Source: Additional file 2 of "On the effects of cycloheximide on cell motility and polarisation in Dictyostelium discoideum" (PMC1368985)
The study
The authors treat Dictyostelium amoebae with cycloheximide, an inhibitor of protein synthesis, and test what it does to uptake, movement, cell polarity and the actin cytoskeleton.

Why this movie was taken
It is the cycloheximide-treated case for one marker; a separate movie shows the same marker without the drug. The cells are starved, aggregation-competent wild-type Ax2 amoebae expressing GFP fused to the actin-binding domain of ABP120, used to follow polymerised actin. They settled on a chambered coverglass, were kept in 2 mM cycloheximide for 1 hour, then challenged, still in the drug, with a micropipette filled with 1 µM cAMP (a chemoattractant), which comes in from the right. Single panel: confocal sections through a 60x objective, with DIC (grey) merged with fluorescence, coloured from red (low) to white (high). Stated interval 2 s, playback 6 frames per second; the file contains repeated frames, so frame number does not give time directly. No clock or scale bar is visible in the two frames supplied.

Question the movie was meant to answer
In a cycloheximide-treated amoeba, does the distribution of the actin marker respond to a local source of cAMP, and if so, where and how?

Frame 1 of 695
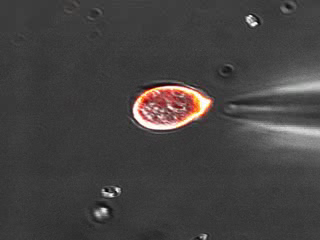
This starved Dictyostelium amoeba carries the machinery for chemotaxis. In untreated cells, cAMP binds the receptor cAR1, and G-protein, Ras and Rac signalling then drives Arp2/3-dependent actin assembly on the side facing the source, while myosin II contracts the rear and flanks. Because that response normally takes seconds, it should not need new protein. Cycloheximide stops translation without binding actin directly, so after an hour the cell depends on proteins it already has, minus any that turn over quickly. The experiment asks whether such a cell can still redirect its actin toward a local cAMP source.

The cell is compact and ovoid, without the long, slender form typical of aggregation-competent amoebae, and probably is weakly polarised. Its F-actin, reported by the ABP120 domain, forms a nearly continuous cortex around a dim, granular, vesicle-filled interior. The cortex is strong along the rear and one flank, but the cell also tapers to a short, actin-filled point facing the nearby pipette tip. That point could be an early response to cAMP, but it could equally be an older protrusion or tail. A single frame cannot separate these, and the brightest cortex may be saturated, hiding differences between front and rear.

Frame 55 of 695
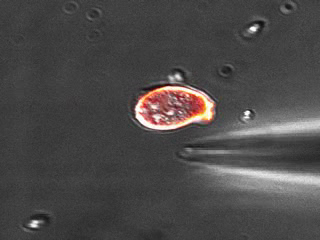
The cell is remodelling its pointed end on the side toward the relocated cAMP source, so it can still reshape that end after an hour in cycloheximide. The point persists while the pipette moves from ahead of the cell to beside its flank. It then blunts, and over roughly 8 s a small lobe swells just outside it on the pipette-facing side, leaving a shallow notch in the flank behind. The lobe is dim at first, with the ABP120-bright line of the older cortex still visible behind it, and it fills with F-actin only in the last image, giving a broader, two-cornered margin.

That order, membrane first and actin second, resembles a bleb, in which pressure lifts the membrane and a new cortex assembles beneath it; Dictyostelium is known to make chemotactic blebs (PMC5051935). A thin pseudopod rising into the confocal section could look similar, so the driving force is a guess. The lobe grows from the pointed end, not from the flank closest to the pipette, which favours the point being a front, though spontaneous protrusion remains possible. The rear cortex stays strong and the body barely advances, so this is local reshaping, not yet migration.

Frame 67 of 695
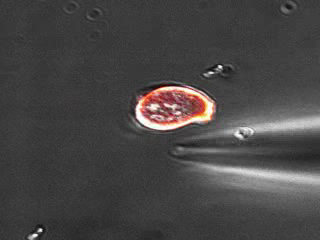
The cell holds its existing front instead of building a new one, although the cAMP source is now beside the middle of its flank. The pipette tip comes in close to that flank, then backs off slightly, yet the flank puts out no protrusion and its ABP120-marked cortex shows no clear local brightening. F-actin still fills the blunt lobe and the notch behind it persists; the lobe's margin shifts only slightly, and the rear stays put. Granules in the interior do change arrangement, so the cytoplasm is probably still mobile, though a small focus shift could contribute.

Because many frames are repeats, this stretch holds only about three new images, roughly 6 s. In untreated cells, cAMP-driven actin assembly begins within seconds, but a visible new pseudopod usually takes longer, so this pause does not show that the drug blocks the response. A flank less sensitive than the front would also fit, and saturation of its already bright cortex could hide a modest F-actin increase.

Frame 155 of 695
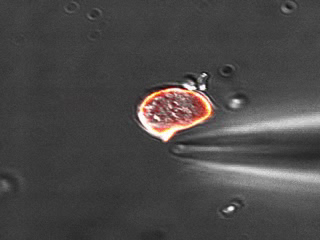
The cell has moved its leading edge to the flank facing the cAMP source, so its actin can be redirected after an hour in cycloheximide. The old front goes first: its lobe and notch smooth away within about 12 s, and its F-actin thins to an ordinary cortical rim. The ABP120 reporter then thickens where the flank meets the former rear, well to the rear side of the opening, and makes a low bump there. Over the next 20 s or so the front slides roughly 30 degrees along the cortex toward the pipette and narrows into an actin-filled point near the tip. The switch takes roughly 35 s.

The pipette stays nearly still, and the protrusion shifts and grows toward it, which favours a cAMP response over spontaneous protrusion. Probably receptor signalling recruits existing Arp2/3 machinery to the flank and biases renewed assembly toward the source, while the old front loses its share or is actively inhibited. This corrects my earlier suggestion of a poorly responsive flank: its response was delayed, not absent. The cell body has barely moved, so reorientation precedes any migration.

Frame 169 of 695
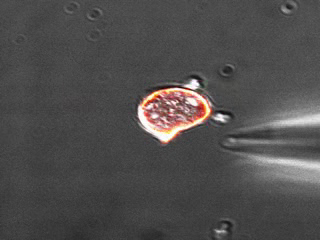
The cell keeps its new front and consolidates it. The narrow point widens at its base into a filled wedge and advances only slightly, with the ABP120 reporter dense from the tip into the adjoining former rear. Probably actin assembly is spreading sideways along the membrane as well as pushing at the tip, still using proteins made before translation was blocked.

Most of the widening is visible while the pipette is still beside the point. The pipette is then pulled back toward the cell's old front, and the wedge persists in the single distinct image that follows. That is about 2 s, too short for filaments to be expected to disassemble or for the front to relocate, so it does not yet show whether this front depends on continued nearby cAMP. The old front shows no clear renewed F-actin or protrusion, and the body stays in place. The withdrawal therefore begins a new test of reorientation, with the nearest membrane again at the old front.

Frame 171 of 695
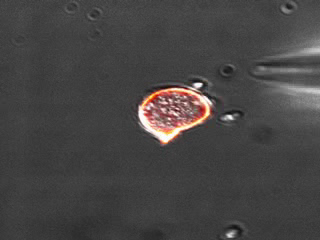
The cell keeps its actin-filled wedge although the cAMP source has jumped to the other side, so its front now points away from the pipette. The tip lies beyond the old front, further from the cell than before, making the old front and its adjoining upper flank the nearest membrane. Neither shows clear new F-actin or protrusion, and the wedge shows no clear retraction.

This is probably only one new image, about 2 s, so the lack of response says little about cycloheximide. Loose particles beside the cell have shifted, so the pipette's movement probably stirred the fluid, and the cAMP gradient may still be re-forming. Even in untreated cells, filament turnover and building a new pseudopod usually take longer. This cell needed tens of seconds for its previous switch. Granules and bright vesicle-like spots inside look different, probably from cytoplasmic movement or a small focus change. The wedge's fate is the next test of whether this front depends on nearby cAMP.

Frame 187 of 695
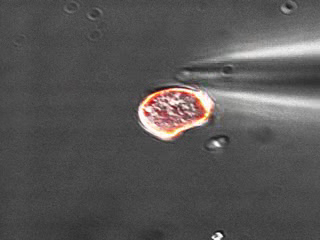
The cell is giving up its wedge-shaped front, which suggests that this front depends on nearby cAMP. As the pipette approaches the opposite side, the wedge's sharp tip holds for one image, then blunts in steps and draws back into a rounded corner, three new images and roughly 6 s in all. The ABP120 reporter stays dense there, so the protrusion collapses before its F-actin visibly clears, though saturation could hide a partial loss. Probably Arp2/3-driven assembly at the tip has fallen while disassembly and cortical tension continue, none of which needs new protein over this time.

In the last image, the reporter also looks thicker along the old front and its upper corner, close to where the pipette tip was just before it moved on over the upper flank. This could be the start of new actin assembly, but no pseudopod has formed, and the pipette's bright edge and a particle sweeping past the cell could add brightness here. The moving particle also shows that fluid is flowing, so mechanical disturbance may contribute to the wedge's collapse.

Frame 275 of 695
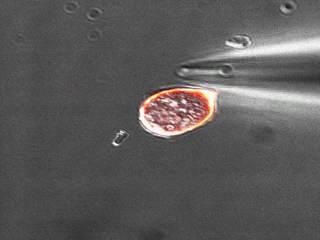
The cell has moved its leading edge a second time, back to the old-front end and then to that end's corner beside the pipette. This supports the earlier thickening there as real actin assembly. ABP120-marked F-actin fills a small bump within about 2 to 4 s and the bump is at full height by about 6 s; it broadens into a smooth crescent by about 10 s. The crescent then slides along the cortex toward the pipette and concentrates into a dense point at the upper corner by about 24 s, which persists but blunts slightly. Meanwhile the former wedge rounds off and the notch beside it fills out, although the cortex there stays bright, probably as part of the rear.

The new front therefore starts within seconds, sooner than in the first switch, and takes most of its time to shift and sharpen, so the cell can redirect actin repeatedly without new protein. Its aim is imperfect: the pipette opening lies over the mid-flank, whose cortex stays thin, while the point grows beneath the pipette shaft. Probably the old-front end retains a bias that competes with the cAMP signal, though fluid flow may also distort the gradient. The body still barely moves.

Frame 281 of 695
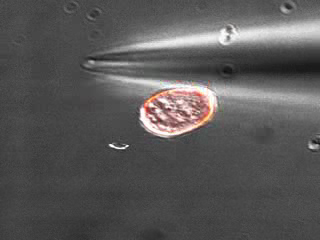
The cell starts to give up its newest front as the cAMP source jumps past its opposite end. The pipette opening now lies beyond the rear, so the actin-filled corner at the old-front end is left well behind it, under the shaft. That corner's point blunts in the first new image and is a smooth, rounded margin by the second, roughly 4 s in all. ABP120-marked F-actin still lines the margin, so, as with the earlier wedge, the protrusion collapses before its F-actin clears. Probably Arp2/3-driven pushing has dropped below cortical tension, which needs no new protein.

No protrusion forms at the rear or along the upper flank, the membrane now nearest the opening, but earlier switches took tens of seconds. The shaft's bright edge overlies the upper cortex and interior, so their brightening is not evidence of new actin. The loose particles beside the cell shift again, so fluid flow or contact with the shaft may have contributed to the collapse.

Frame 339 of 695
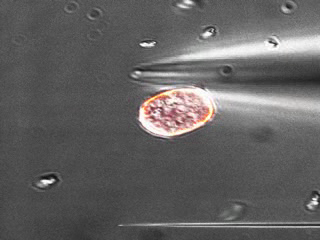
The cell stays rounded, with no clear front, although the cAMP source has settled beside its upper flank near the rear. The opening moves back from beyond that end early on and then holds nearly still, yet the nearest cortex remains a thin ABP120-marked rim. F-actin stays thicker around the rear and at the old-front corner under the shaft, but neither end extends a lasting protrusion. Only the granular interior keeps rearranging, which argues against a wholly inert cell, though focus shifts could contribute.

This lasts roughly 23 s. The first switch needed about 35 s to complete, so a slow response remains possible, but the second had raised a bump within seconds, so this flank is at least slower than the old-front end was. Probably both ends retain enough cortical actin to resist bulging, while signalling has not yet favoured one site. A shallow or distorted gradient could also explain the delay: loose particles keep drifting, so the fluid is moving. The shaft's bright edge makes any actin gain at the upper corner uncertain. In the last image the source is already being taken away: the pipette is caught a second time, far below the cell, while the picture is still being scanned.

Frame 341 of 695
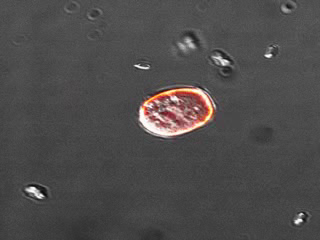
The cell has just lost its nearby cAMP source: the pipette has left the field, but the cell stays rounded and attached in the same place, with no new front. This is probably only one new image, about 2 s, so the unchanged outline says little about its response. The loose particles are displaced while those stuck down stay put, so the withdrawal probably stirred the fluid and helped disperse the local gradient.

Without the shaft's glare, the cortex can be read more reliably. ABP120-marked F-actin is strongest along the rear and lower flank, moderate at the old-front corner, and thin along the upper flank that faced the opening. Much of the earlier brightness in the upper cortex and interior therefore came from the shaft, and that flank had probably not built a strong actin response. What follows tests whether the cell polarises without a nearby source; any new front now would more likely reflect spontaneous activity or lingering cAMP signalling.

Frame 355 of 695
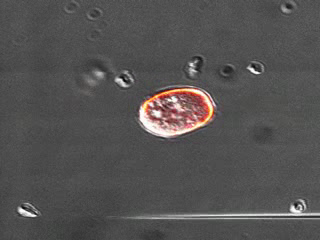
The cell stays rounded and unpolarised, and the source-free test ends before it can say much. Only two new images follow, roughly 4 s, and the pipette is already passing through in the second of them. During the gap no front forms spontaneously, and ABP120-marked F-actin keeps the same pattern: thick along the rear and lower flank, thinner along the upper flank. Only the interior changes, as granules and bright vesicle-like spots rearrange, so the cytoplasm is probably still mobile, although focus could contribute.

The pipette appears only as a thin streak more than a cell length below the cell, which probably means it was moving while the picture was being scanned. The cAMP source is therefore on its way back rather than settled, and no stretch of membrane can yet be called its target. The cell shows no protrusion, which is expected after so brief an exposure, and its saturated cortex could hide a small F-actin gain. Loose particles have shifted again, so any gradient is probably still being stirred.

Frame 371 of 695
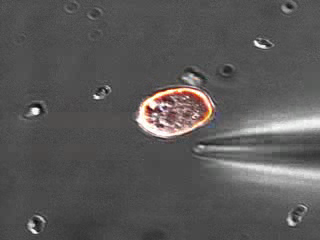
The cell remains rounded with no established front, but the far end of its rear now carries a small, ABP120-bright nub. The cAMP source crosses from the lower side to beyond the upper flank, passes over the cell with its opening just beyond the rear, then drops below the lower flank and draws back toward the old-front end. The nub is visible after the opening leaves the rear and persists in the next image, so it could be an early local actin response. Contact with or suction from the passing pipette is an equally plausible cause, and no pseudopod has formed.

The lower flank, now near the source, stays smooth. Brightening of the rear and lower interior under the shaft largely disappears when the shaft moves off, so it was not lasting actin assembly. Only about four new images, roughly 8 s, are involved, and the source kept moving, so no stretch of membrane faced it for long. The cell has probably not had a stable gradient long enough to polarise.

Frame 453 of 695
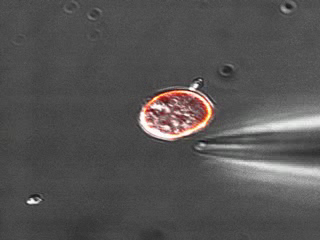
The cell stays rounded and builds no clear front, although the cAMP source now holds nearly still beside the lower flank, toward the old-front end. This lasts roughly 33 s, close to the 35 s of the first switch, so a moving source alone no longer explains the weak response. F-actin is not wholly unresponsive, however. The thickest ABP120 patch, with a shallow corner, sits where the lower flank meets the rear for about the first 20 s; the brightest stretch then lies further along the flank, nearer the opening. This could be weak actin assembly shifting toward the source, but saturation limits the comparison and nothing deserves the name pseudopod.

The rear nub smooths away, so it did not start a stable front. The upper flank's cortex dims, probably through reduced F-actin away from the source, though bleaching or focus could contribute. Receptor adaptation or a shallow gradient could explain the weak response; fading responsiveness under cycloheximide is also possible.

A small particle lodges against the upper flank and keeps pivoting there. It is probably tethered, but the cell forms no visible actin-rich phagocytic cup around it.

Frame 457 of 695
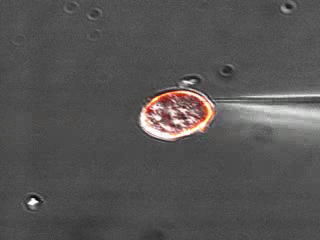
The cell puts out its first distinct protrusion in this long, rounded phase: a small ABP120-bright nub on the lower flank near the old-front end. It lies on the membrane that faced the pipette opening during the roughly 33 s hold, so it could be a delayed cAMP response, probably made by existing actin machinery. The shallow corner nearer the rear does not sharpen and is not where the nub forms.

The nub appears in a single new image, about 2 s if recording was continuous, just as the pipette sweeps from the lower to the upper side of the old-front end. The thin, squeezed outline of the pipette suggests it was moving while the picture was scanned, so its apparent contact with the membrane is uncertain. The sweep passes close to the nub, so contact, suction or fluid drag could have pulled out the cortex, and it is too soon for a response to the new position. Compression blocks blur the nub's outer edge, so its exact shape is uncertain.

The membrane now nearest the opening has no clear new F-actin. Whether the nub grows or collapses should help separate a committed front from a passing disturbance.

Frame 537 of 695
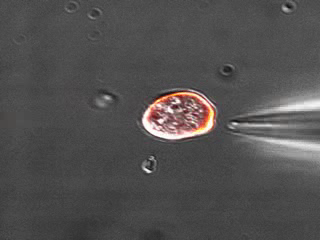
The cell abandons the nub, then builds a new actin-rich region at the old-front end, facing the cAMP source. The nub blunts within about 4 s as the pipette backs off and is gone within about 11 s, so it was a passing event, possibly pulled out or disturbed by the pipette.

After the opening has stayed in front of this end for about 12 s, ABP120-marked F-actin thickens on its lower side, swells into a small bright corner, and then spreads into a broad band across the face nearest the opening. This takes roughly 14 s and continues while the pipette is nearly still, which favours local cAMP-driven assembly over mechanical disturbance. It also weakens the idea that responsiveness had faded. Probably this end retains a bias that makes it easier to activate.

The front is still blunt, with only slight bulging. The rear remains F-actin-rich and the body hardly moves, so actin redistribution is again separate from migration. The particle has left the upper flank without being engulfed.

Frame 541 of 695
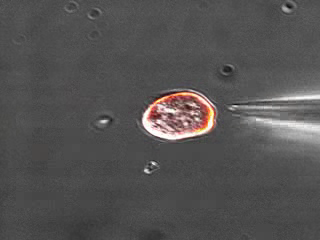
The cell keeps its new actin-rich face at the old-front end while the cAMP source shifts sideways, from opposite the lower part of that face to opposite its upper part. The ABP120-marked band keeps nearly the same extent and stays thickest on the middle and lower face, so F-actin has not yet followed the opening. The face looks slightly more dented near its middle, but this is too small to call a retraction or the start of two separate lobes.

This is only one new image, about 2 s, so no relocation would be expected even without cycloheximide. The nearby loose particles have shifted or turned, so the gradient is probably being disturbed as it re-forms. Interior granules are again rearranged, probably by cytoplasmic movement or a small focus change. Because the source has moved only a short way along an already active face, the next images can show whether the cell steers this front by shifting its actin upward, rather than dismantling it and starting another.

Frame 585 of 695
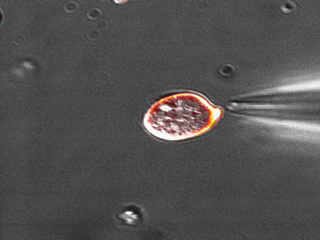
The cell steers its active front toward the cAMP source, replacing a broad actin band with one focused protrusion. The pipette stays nearly still. The ABP120 signal on the lower face, now further from the opening, fades over the first 6 s or so, while the slight dent smooths away and the face becomes gently pointed by about 8 s. Within roughly the next 6 s, an ABP120-bright spot on the middle to upper face swells into a knob just short of the opening, and the knob persists in the later images. The front thus moves partly by losing F-actin on one side before gaining it on the other, although the face itself never retracts.

This is about twice as fast as completing an earlier switch, probably because the face was already active. Local positive feedback through Ras and Rac, with competition for Arp2/3 and actin, could narrow a broad response in this way without new protein. The delayed growth toward a stationary tip and the dense F-actin favour cAMP guidance over suction, though suction is not excluded. Loose particles still drift in the fluid, so this aim survives some flow. The rear stays F-actin-rich and barely advances, so this is still polarisation rather than clear migration.

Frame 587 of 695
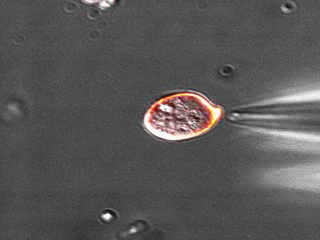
The cell keeps its focused, actin-rich front while the cAMP source slides a short way along the face, from slightly above the knob's tip to slightly below it. The ABP120-bright knob stays in place with nearly the same shape, and its outer corner looks at most slightly sharper, which is within compression noise. The knob is not dragged along as the pipette moves, which weakens suction or adhesion to the glass as the cause of its shape and further favours F-actin built by the cell itself.

This is probably only one new image, about 2 s, too short for filaments to turn over or for signalling to shift the front, so it says nothing about drug sensitivity. The lower face, now closer to the opening, shows no clear F-actin gain. Loose particles have moved considerably, so fluid flow is probably disturbing the gradient again. Next, the cell may bend this knob downward, rebuild actin on the lower face, or simply hold the existing front.

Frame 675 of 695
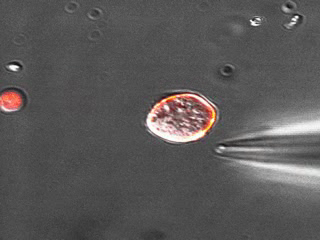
The cell dismantles its focused front after the cAMP source moves down to the lower front corner, rather than bending the knob toward it. The knob blunts to a simple point over about 11 s and is smooth by roughly 18 s, slower than the earlier collapses, while ABP120-marked F-actin persists as a band across that face. Probably Arp2/3-driven pushing loses its local signal and cortical tension rounds off the bulge; this again fits a front that depends on nearby cAMP.

For the remaining 18 s or so the cell stays largely rounded. The bright cortex of the lower flank forms a small, sharp corner on the side toward the opening, lasting about 12 s, and then extends further toward the pipette as that corner softens. This could be early F-actin assembly facing the source, but saturation limits the comparison and no pseudopod forms. The pipette also backs off slightly, weakening the stimulus.

Rounded, diffusely fluorescent bodies, possibly detached cells, drift past, so flow may still distort the gradient. The amoeba remains essentially in place.

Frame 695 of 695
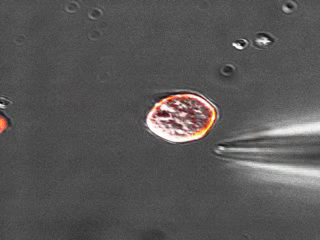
The cell ends the movie rounded, without a front, although the cAMP source holds nearly still off its lower front corner. ABP120-marked F-actin there makes at most a slight, bright corner early in these roughly 8 s, then returns to a thinner, dimmer rim. This weakens my earlier suggestion that actin assembly was beginning toward the opening. About 42 s have passed since the source moved down, longer than the first switch took, so this response is weak or delayed. The pipette's slight retreat, a drifting gradient, receptor adaptation or waning responsiveness could each explain it.

Overall, the cell repeatedly redirected F-actin to membrane near the source, with the first gain anywhere from seconds to about 16 s after the source settled and a finished front in roughly 14 to 35 s, and its fronts collapsed when the source moved. Probably pre-existing signalling and actin machinery suffices for this. However, responses were inconsistent, the rear stayed F-actin-rich, and the body barely migrated. Only the untreated movie can show whether cycloheximide causes those limitations.

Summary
In untreated *Dictyostelium*, cAMP receptors signal through G proteins, Ras and Rac to Arp2/3, building F-actin at a front while myosin II contracts the rear. This cell, an hour into cycloheximide, reused what was probably existing machinery. Times take five file frames per 2 s image (139 images, about 278 s).

It began with an actin-filled point facing the pipette. By about 62 s, the ABP120 reporter had moved to the lower flank and formed a new point there. That wedge had blunted by 74 s, after the source jumped away. A front appeared at the old-front end by 80 s and had sharpened at its upper corner by about 98 s. This collapsed by 112 s, and the cell then stayed largely rounded until about 182 s, when a brief nub appeared. F-actin spread across the face near the source by 214 s and focused into a knob by 230 s. The knob flattened over about 18 s after the source moved, and the cell ended rounded. Against particles stuck to the glass, the body advanced only about a fifth of its length.

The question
Partly answered: the actin marker can respond to local cAMP in this treated cell. The clearest evidence is the switch to the flank beside the pipette (frames 67–155), then F-actin spreading and focusing toward a nearly stationary opening (457–585). In both full switches the new front began off-target and slid some 25–30 degrees along the cortex toward the opening. The wedge's collapse after source removal (171–187) supports dependence on nearby cAMP. The response is local F-actin thickening that grows into a short protrusion.

It was not reliable: the front at frame 275 stopped short of the opening, and little formed during frames 281–453 or 587–695, although the source was moving or absent for part of the first period. With one cell, fluid flow, saturated cortex and no buffer-only pipette here, guidance is likely rather than proven. In the untreated ABP120 movie the cells are flat and angular with several spiky, actin-rich projections, and one corner swells about 8 s after the pipette settles nearby. The treated cell's onset, seconds to about 16 s, is not obviously slower; its compact shape and short protrusions are what differ. Treated cells in the companion actin and CRAC movies are also rounded and can still move their marker toward the pipette. These are single examples, so they suggest rather than measure a drug effect.

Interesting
First, fronts lose their shape before their F-actin visibly clears, in about 4–18 s, whereas completing one takes about 14–35 s. Falling Arp2/3-driven pushing under steady cortical tension could explain this. In other *Dictyostelium* pseudopods, F-actin falls about 3 s before extension stops, and myosin arrives just before retraction (PMC7877599); saturation here could hide such an early fall. Imaging unsaturated F-actin, Arp2/3 and myosin II together in source-removal tests would help.

Second, the old-front end seems easier to reactivate: it raised a bump within about 6 s at frames 187–201, and once already active it focused in about 14 s. This could be a polarity memory. Moving amoebae are reported to keep a position memory of about 20 s and a myosin-based polarity memory of about 2 min (PMC7877599); the gaps here, tens of seconds to about 90 s, would fit the longer one. Confidence is low to moderate, since pipette positions were not matched; presenting equal stimuli to each end while imaging active Ras would test it.

Third, the rear and lower flank stay F-actin-rich through most source positions. A stable, contractile cortex could limit polarisation and migration. The persistence is clear, but its function is a guess, and saturation or focus may exaggerate it. Unsaturated z-stacks, a cytosolic reference, myosin II imaging and matched untreated cells would test this.

